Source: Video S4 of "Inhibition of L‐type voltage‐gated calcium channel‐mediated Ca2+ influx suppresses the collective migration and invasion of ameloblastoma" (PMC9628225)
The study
The authors study ameloblastoma, a locally invasive tumour of the jaw, and test what calcium entry through L-type voltage-gated calcium channels does in its cells, using a human ameloblastoma cell line (AM-1), cells from patients and mouse implants.

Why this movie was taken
It is part of the 3D culture tests. AM-1 cells were grown as spheroids, stained with a live-cell dye (CellTracker Red; it shows the cells and does not report calcium), embedded in rat tail collagen type I gel and filmed by fluorescence microscopy. Three labelled panels, left to right: Mock (no added calcium chloride or drug), Ca2+ (calcium chloride added; 1.2 mM in the methods), and Ca2+ w VPM (calcium chloride plus verapamil, an L-type channel blocker; dose not stated). One spheroid is centred in each panel. According to the methods, one image was taken every 15 min for 72 h. No clock or scale bar is visible in the frames supplied.

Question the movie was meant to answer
How do the spheroids and their cells behave in the gel over time, and does this differ between the three conditions?

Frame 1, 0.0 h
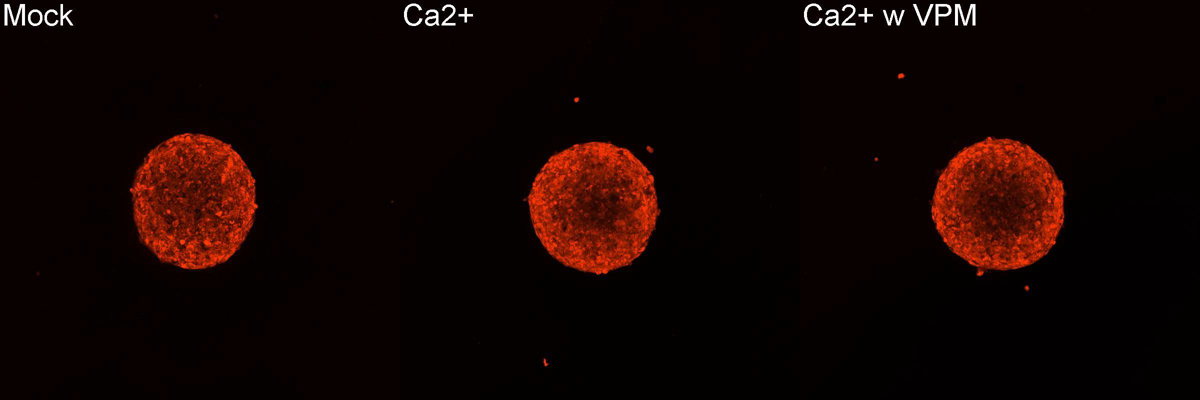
Each AM-1 spheroid is a ball of tumour epithelial cells held together by cell-cell adhesion and surrounded by collagen I, a stand-in for the stroma that ameloblastoma invades. In other epithelial tumours, rim cells grip collagen through integrins, pull on it with actomyosin and often cut it with proteases, leaving as connected strands or as single cells depending on how firmly their junctions hold. Calcium could act on both sides of this balance: outside the cell it stabilises cadherins, and entering through L-type channels it can drive contractility, motility and gene expression. Verapamil should block mainly the entry route, so the third condition tests whether any effect of added calcium needs those channels. Mock has no added calcium, but its medium is probably not calcium-free.

At the start, all three spheroids are compact, nearly round and of similar size, with tightly packed cells and a fairly smooth rim; no strands enter the gel, so invasion has not visibly begun. A few cells or small clusters lie apart from the calcium and verapamil spheroids, probably shed during embedding rather than migrated. The dimmer centres, clearest in those same two, may reflect poor dye or light penetration, and do not establish a dead core.

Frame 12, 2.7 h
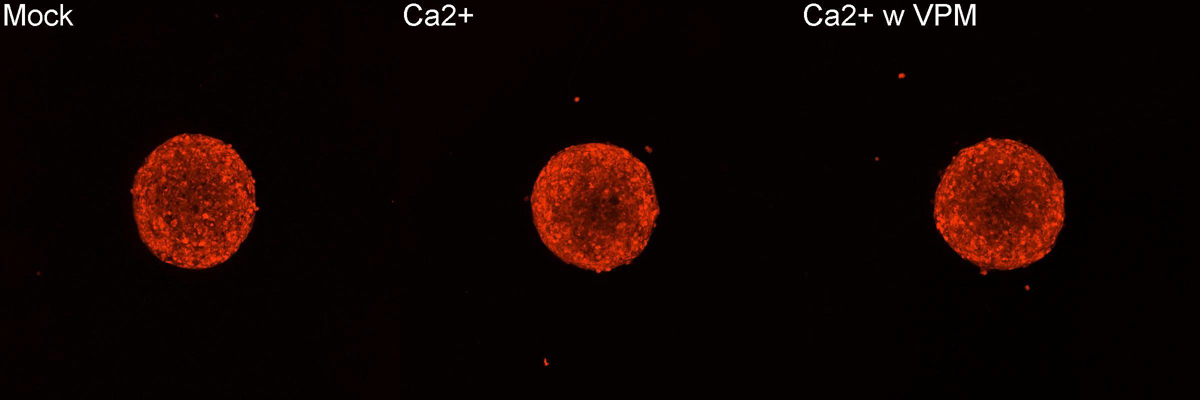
The spheroids are settling into the gel rather than invading it: cell-cell adhesion and cortical tension still outweigh any pull into the collagen, and no strand leaves any rim. The calcium spheroid draws in by about 2% of its width and the verapamil spheroid by about 1%, the latter within the first hour, while Mock hardly changes. This could be actomyosin compaction aided by calcium-stabilised cadherins, which verapamil should not directly block, but so small a change in one spheroid per condition could also be settling of the gel.

Surface cells are not frozen. The mottled pattern of labelled cells rearranges in all three, and a small ring-like group becomes distinct on the verapamil spheroid, probably through local cell shuffling; its meaning is unclear. The isolated cells farther out stay in place, supporting shedding at embedding over migration. A lag before invasion is expected while cells attach to and remodel collagen, so no effect of calcium or verapamil on invasion can be judged yet.

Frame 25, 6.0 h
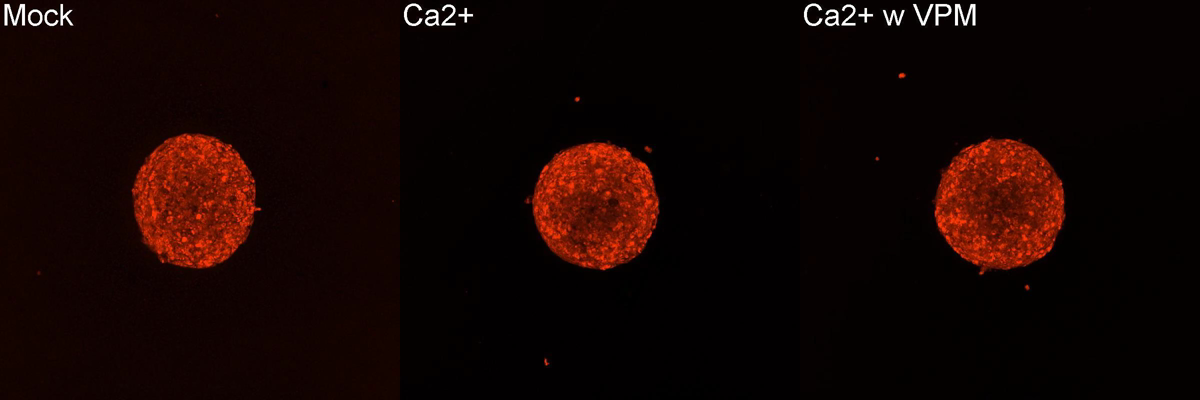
Rim cells are beginning to engage the collagen, but cell-cell cohesion still holds every spheroid together. The calcium spheroid keeps tightening slowly, by about another 1% of its width since 2.7 h, while the other two change by about half a percent, too little to interpret. Mock's rim shows the clearest activity: a short projection on one flank lengthens slightly into the gel, and a small bump forms on the lower rim from about 4.5 h. These are probably surface cells extending protrusions through actin assembly and integrin attachment, though a cell rounding out of the surface could also look like this. Neither is yet an invading strand.

The calcium spheroid keeps a small projection on one side while its opposite flank becomes smoother, consistent with cells being drawn into the cohesive surface. Below the verapamil spheroid, the cell at the rim becomes more elongated, so verapamil has not abolished shape change. The outlying cells remain in place. Similar small movements in all three conditions do not yet separate a calcium effect from ordinary rim activity; Mock's slightly brighter background is probably an imaging change, not dye-labelled cells spreading.

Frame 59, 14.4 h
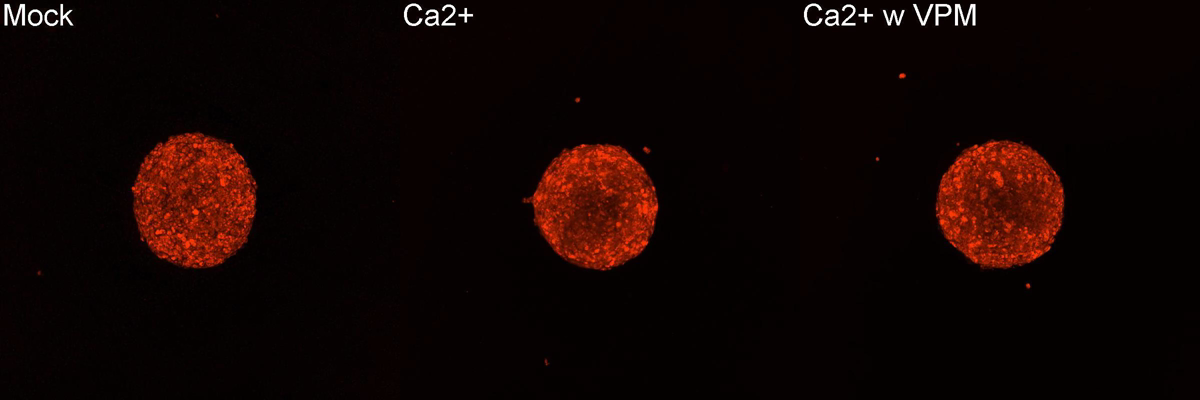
Cohesion is still tightening two of the spheroids: since the start the calcium spheroid has drawn in by about 5% of its width and the verapamil spheroid by about 4%, steadily rather than in one early step, whereas Mock has lost about 1%. In other spheroids E-cadherin and actin drive compaction (PMC6361217), so added calcium probably strengthens cadherin junctions that actomyosin then pulls on. Verapamil barely slows this, suggesting that it needs little L-type entry, though one spheroid per condition leaves this open.

The calcium spheroid also has the most persistent contact with the gel. Its small flank projection lengthens unevenly from about 8.7 h, thins near 13 h and is broader by 14.4 h, with the neighbouring rim drawn into a slight point. Probably one or a few cells grip collagen through integrins and pull on cells joined to them by cadherins: a possible leader site, not yet a strand.

Mock's flank projection is gone by about 10 h and its lower bump flattens, so these were transient protrusions or cells taken back into the surface. A rounded cell persists on the opposite rim. In verapamil, the elongated rim cell disappears by about 13 h, through reabsorption, detachment or loss of focus.

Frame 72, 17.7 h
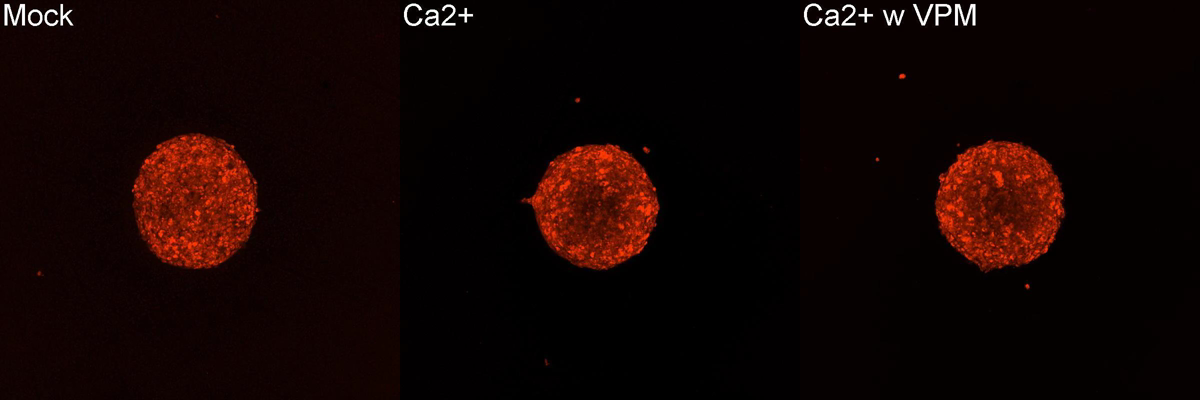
The projection on the calcium spheroid is becoming a multicellular structure: its tip hardly advances, but its base fills in, and from about 16.7 h the neighbouring rim is drawn into a continuous cone. This strengthens the leader-site reading. Probably cells at the tip hold collagen through integrins while actomyosin tension, passed through cadherin junctions, recruits followers. Followers crawling outward would look similar, and the gel fibres that would show traction are not labelled. It is still a stub rather than an invading strand.

Rim activity is not confined to added calcium. On Mock's flank, a small cell or protrusion shows intermittently from about 15.4 h and stands out clearly by 17.2–17.7 h. The verapamil spheroid shows a small point on its lower rim from about 17.2 h, so whether it lasts is unknown; a focus shift could contribute.

The calcium and verapamil spheroids go on tightening, by less than 1% of their width here, while Mock holds. The pair of cells nearest the calcium spheroid has by now drifted toward it by about 3% of its width, keeping pace with the retreating rim, while cells farther out stay put. The gel close to this spheroid may be drawn in with it, or the pair may be attached or crawling. One rim site cannot show dependence on L-type channels.

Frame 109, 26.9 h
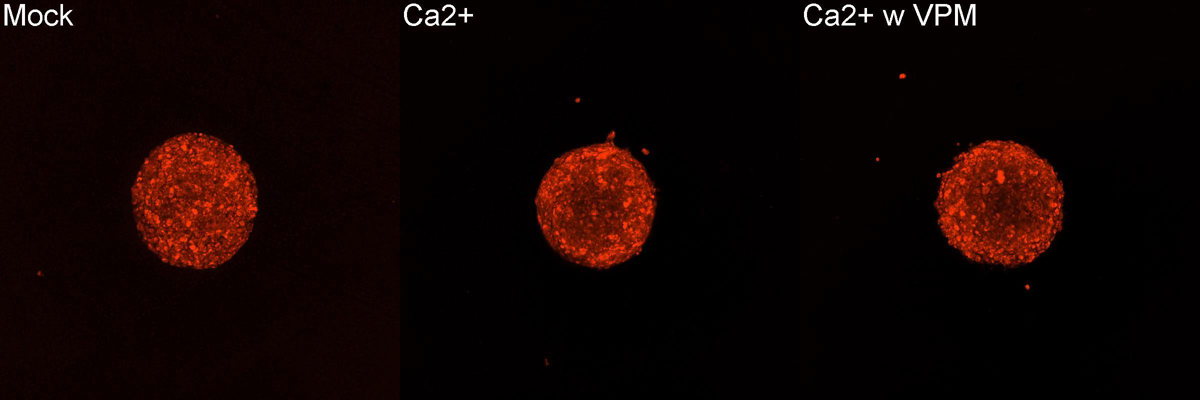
Rim cells on the calcium spheroid are probing the collagen in turns rather than building one lasting invasion front. The flank projection thins and reaches its longest at about 22.4 h, then shortens and is gone by 26.9 h, leaving a rounded rim. This corrects my leader-site reading: the cone was reversible. Probably its grip on collagen slipped or was released, and actomyosin tension and cadherin adhesion drew the cells back. Detachment is less likely because no freed cell appears beside it, though loss of focus could hide one.

Meanwhile, a bump on the upper rim grows from about 20.7 h into a stalk with a rounded tip and broadening base. Dim, fleeting tufts also show beyond the opposite flank and lower rim between about 24 and 26.5 h, probably other probing cells partly out of focus. The nearby outlying pair does not join the stalk, but continues its slow drift toward the body.

The calcium and verapamil spheroids reach about 93% and 94–95% of their starting width, against 98–99% for Mock, so cohesion still tightens both. Mock's flank cell and verapamil's lower point disappear, while small rounded cells loosen along verapamil's upper flank from about 25 h. None of the three spheroids has spread into the gel.

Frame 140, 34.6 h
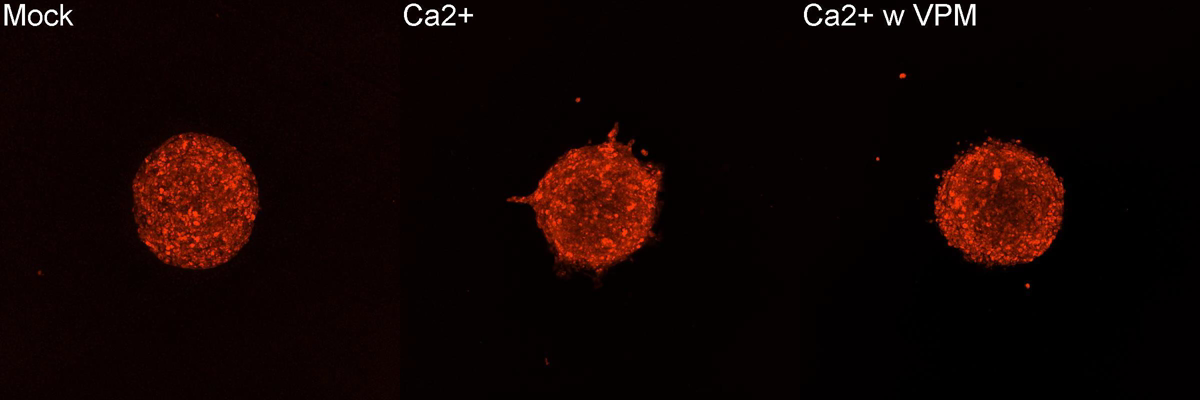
Rim cells on the calcium spheroid are now invading the collagen at several sites at once, mostly as connected groups, just as the body stops tightening. A flank strand appears from 28.2 h, is continuous with a drawn-out cone of rim by 30.9 h, reaches nearly full length by about 32 h, then holds. Probably a leader grips collagen through integrins while cadherin junctions pull followers into its base. The upper stalk shortens at 29.4 h, then regrows longer, with small projections beside it, so protrusions still slip and re-form. From about 28–30 h, the lower rim and opposite flank fray again into dim fringes, which persist this time and are probably cells entering gel above or below focus. "Probing in turns" no longer fits: active sites now coexist.

Mock stays smooth. Verapamil's upper and side rim becomes rougher, with small rounded cells or short points, but no strand forms, although this spheroid tightened almost as much as the calcium one. Calcium-linked compaction therefore does not by itself lead to invasion. The contrast fits a role for L-type calcium entry, though one spheroid per condition cannot establish it, and verapamil might also impair the cells non-specifically.

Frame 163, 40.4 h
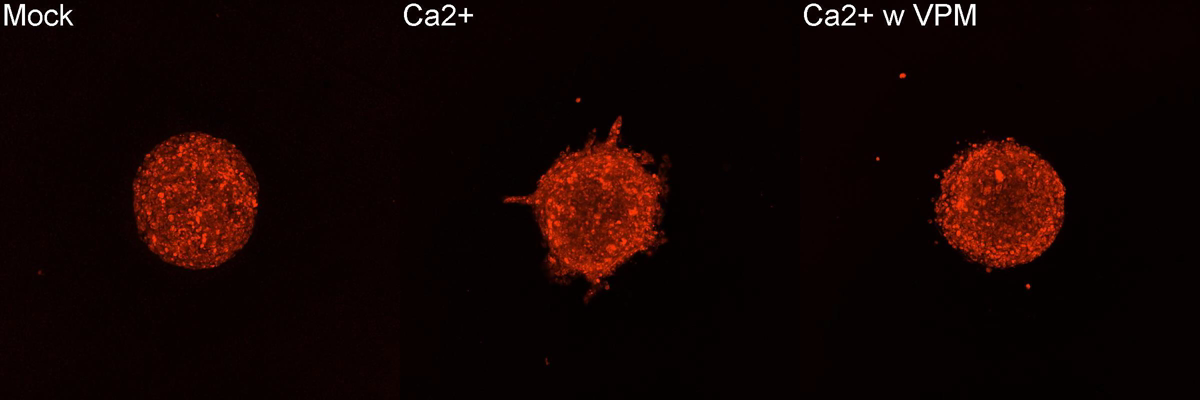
Rim cells on the calcium spheroid are consolidating their invasion: strands that used to slip back now persist, and new ones join them. The flank strand holds its length for the whole interval while its shaft becomes more even and its basal cone flattens, so followers have probably moved into it or tension on the rim has eased. The upper stalk thickens, then lengthens slowly, with a second projection growing beside it from about 37 h. The dim lower fringe resolves into a point by 36.6 h that lengthens into a strand, supporting real cell entry into the gel there.

Turnover continues: a small rounded bump on the upper flank and a thin lower-side projection each appear and are lost within hours. From about 37 h the side fringe reaches the outlying pair of cells, which can no longer be told apart from it by 40.4 h. The invading front has overtaken them, so not every grain in the fringe has come from the rim, and single-cell escape is uncertain.

The main body begins to widen again, by about 3%, as contraction gives way to outgrowth; rim cells loosening or merging with the fringe could do this, as could growth. Mock remains smooth, and verapamil keeps its rough rim without strands.

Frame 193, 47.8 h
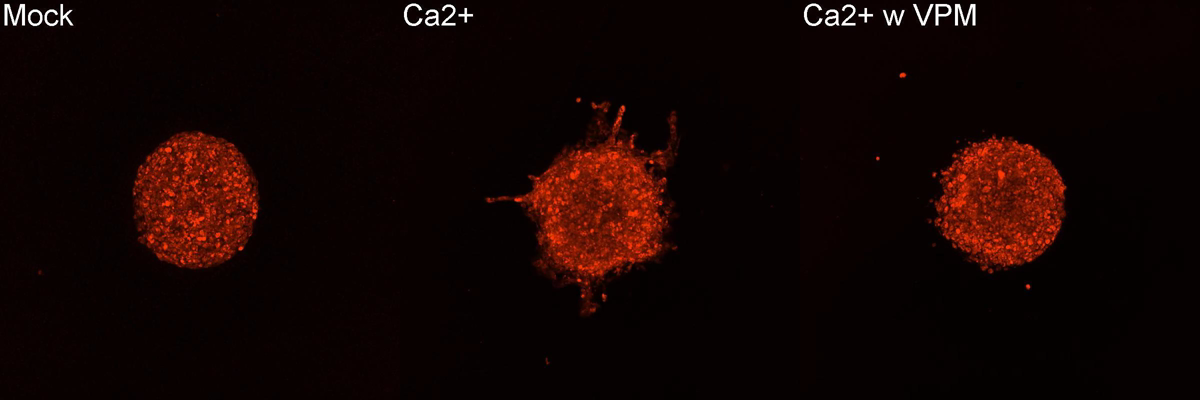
Collective invasion by the calcium spheroid is speeding up, led by different rim groups in turn. On the upper shoulder, the cell fringe becomes a point by about 43 h and lengthens into one of the longest strands by 47.8 h, bridged to the rim by thin, beaded cells. The flank strand stalls until about 44 h, then advances while its base draws out into a cone again, probably as followers come under renewed tension. The lower strand straightens early, then mostly holds.

The upper stalk corrects my view that strands now simply persist. From about 43 to 45 h its tip cells look cut off from the base, yet by 47.8 h a long continuous strand stands there beside a dimmer, branching one. Stretching and refilling by followers could explain this, as could dim or out-of-focus links. Grains beside the lower strand also look separate, so single-cell escape remains possible.

Mock stays smooth. Verapamil's rim remains rough without strands, so the contrast widens.

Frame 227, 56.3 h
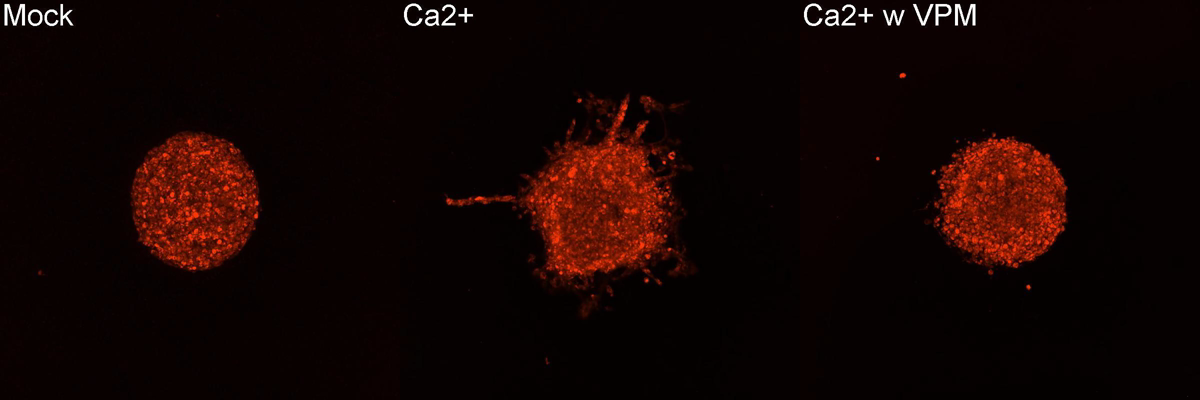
The calcium spheroid now invades in two ways: as firm, multicellular cords and as looser, branching chains. The flank strand advances steadily by about a third of the body's diameter, growing longer than any other. A brightly labelled cell enters its base at the start and moves along the shaft toward the tip by about the same distance, direct evidence that followers travel out within the cord; its basal cone shrinks to a narrow, sometimes dim neck as they do. The upper stalk beside it thickens and lengthens, and shorter strands sprout nearby.

The shoulder strand does the opposite. Its tip cells clump by 49–50 h, its shaft fades, and by 56.3 h fine, curved links join scattered cells. The lower strand also frays into dim pieces. Weaker cadherin contacts or cells stretching could explain this; loss of focus could too, so true detachment is unproven.

The body turns angular from about 52 h, with straighter edges between corners, probably reflecting uneven outgrowth or traction. Mock stays smooth. Verapamil's rough rim forms no multicellular strand, but from about 50 h one cell at its flank sends out a fine process into the gel, so these cells can still protrude without followers joining in.

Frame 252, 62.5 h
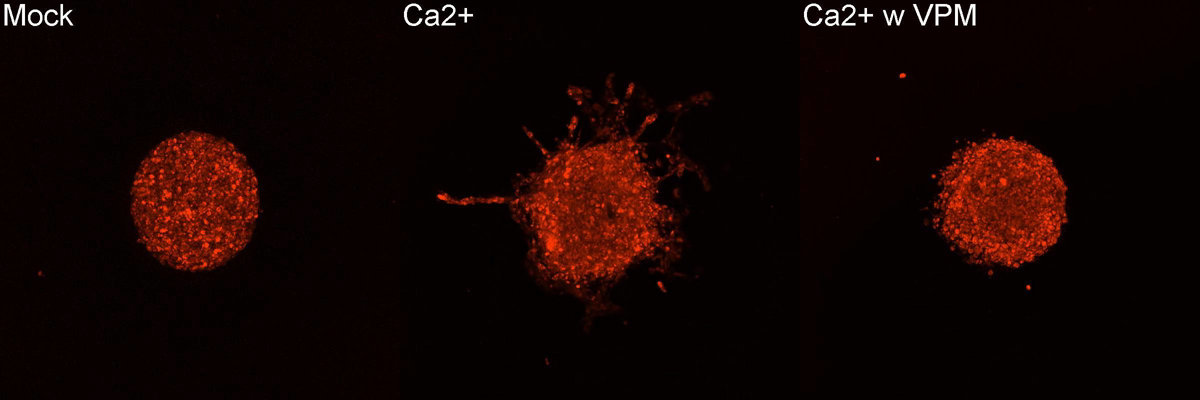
Invading cells on the calcium spheroid are stretching their links to the body as the front moves outward. The upper cord corrects my "firm" label: its thick shaft thins from about 57 h while the tip moves on, leaving a compact tip group on a faint, interrupted stalk by 62.5 h. Neighbouring strands take the same club-tipped form, and a new one emerges at about 58–60 h and lengthens. Leaders probably pull on collagen faster than followers refill the shaft, though loss of focus could exaggerate gaps. The flank strand stays continuous and advances only slightly, but inside it the bright follower covers about a quarter of the body's diameter and joins the tip group by 62.5 h, so the tip thickens at least partly by arrival of followers.

At the lower side, a short strand becomes an elongated tip on a thin tether by 59.3 h; the tether is lost from view by about 60 h while the tip moves unevenly outward. This is the best evidence so far for escape, but an unseen link remains possible.

The body's corners soften as cells fill the lower flank, so the angular shape was temporary. Mock stays smooth. Verapamil's fine process holds its reach, but no cells follow it and no strand forms.

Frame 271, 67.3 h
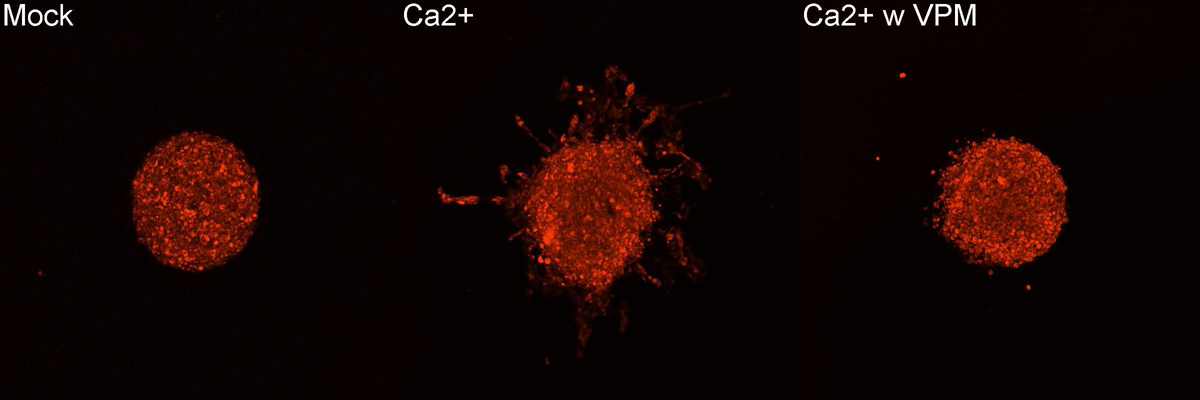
Cells on the calcium spheroid are moving back as well as out, so its strands are two-way streets. The flank cord's tip barely advances, but from about 65.5 h the bright cell and much of the thick tip group shift back toward the body, leaving a thin tip and a bulky middle. Near the base the shaft fades, and by 67.3 h a gap separates the outer cord from a few cells beside the rim. Cells redistributing along the cord, rather than leaders pulling free, probably opened it, though weak junctions or a link out of focus could contribute.

The lower-side tip removes my best case for escape: a thin tether reaches the body at 64.0 h, fills into a continuous multicellular strand by about 65 h, and then shortens toward the body. Elsewhere, an upper stalk lengthens slightly, a shoulder strand reaches outward as a thin line, and the lower strand lengthens mainly by 65.8 h. Dim cells collect beyond the opposite flank from about 64 h while the nearby rim draws in and the body becomes narrower and taller, consistent with cells leaving that side or uneven traction.

Mock stays smooth. Verapamil's rough rim remains, and its fine process has shortened to a stub without being followed.

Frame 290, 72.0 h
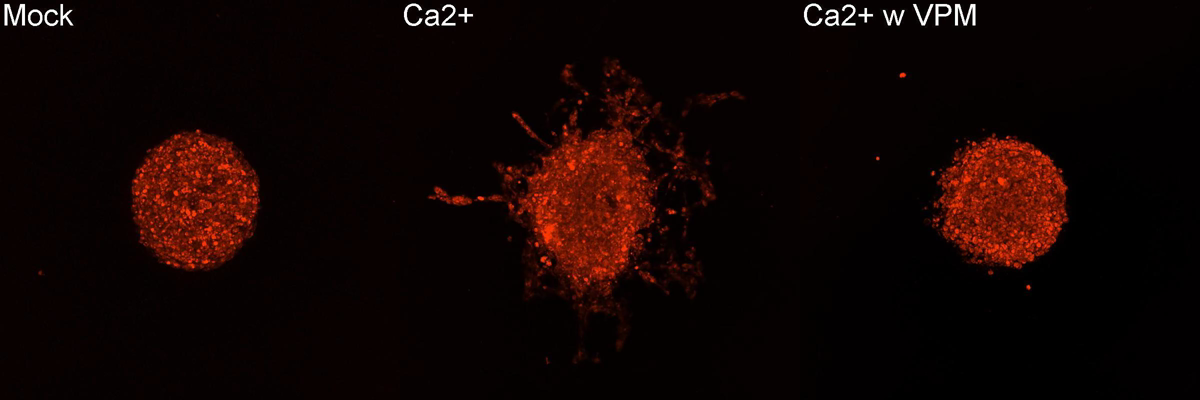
Strands on the calcium spheroid keep breaking and re-forming their links, so its invasion remains largely collective but loosely held. In the flank cord, the gap near the base narrows to a thin bridge, but the main group continues back toward the body until about 69 h and briefly leaves several rounded tip cells cut off. By about 70.3 h it reaches them again, and the tip then advances slightly. The bright cell stays behind in the shaft, which is still interrupted around it. Separated cells can therefore be recaptured, or were joined by links too thin or out of focus to see.

The outer club-tipped stalk on the upper flank becomes an evenly thick cord by about 70–72 h, probably as cells move up behind a leader still gripping collagen, whereas the central upper cords lose their outlines in a tangle of cells. The shoulder line thickens into a multicellular segment with a dim, broken base, and the opposite flank's cells form sparse, branching chains. The lower strand thins as its cells reach farther out. The body elongates toward the upper and lower strands, consistent with traction.

Mock stays smooth, and verapamil's rough rim never produces multicellular strands. Across 72 h, this fits calcium-driven invasion needing L-type entry, but single spheroids cannot exclude off-target or toxic effects of verapamil.

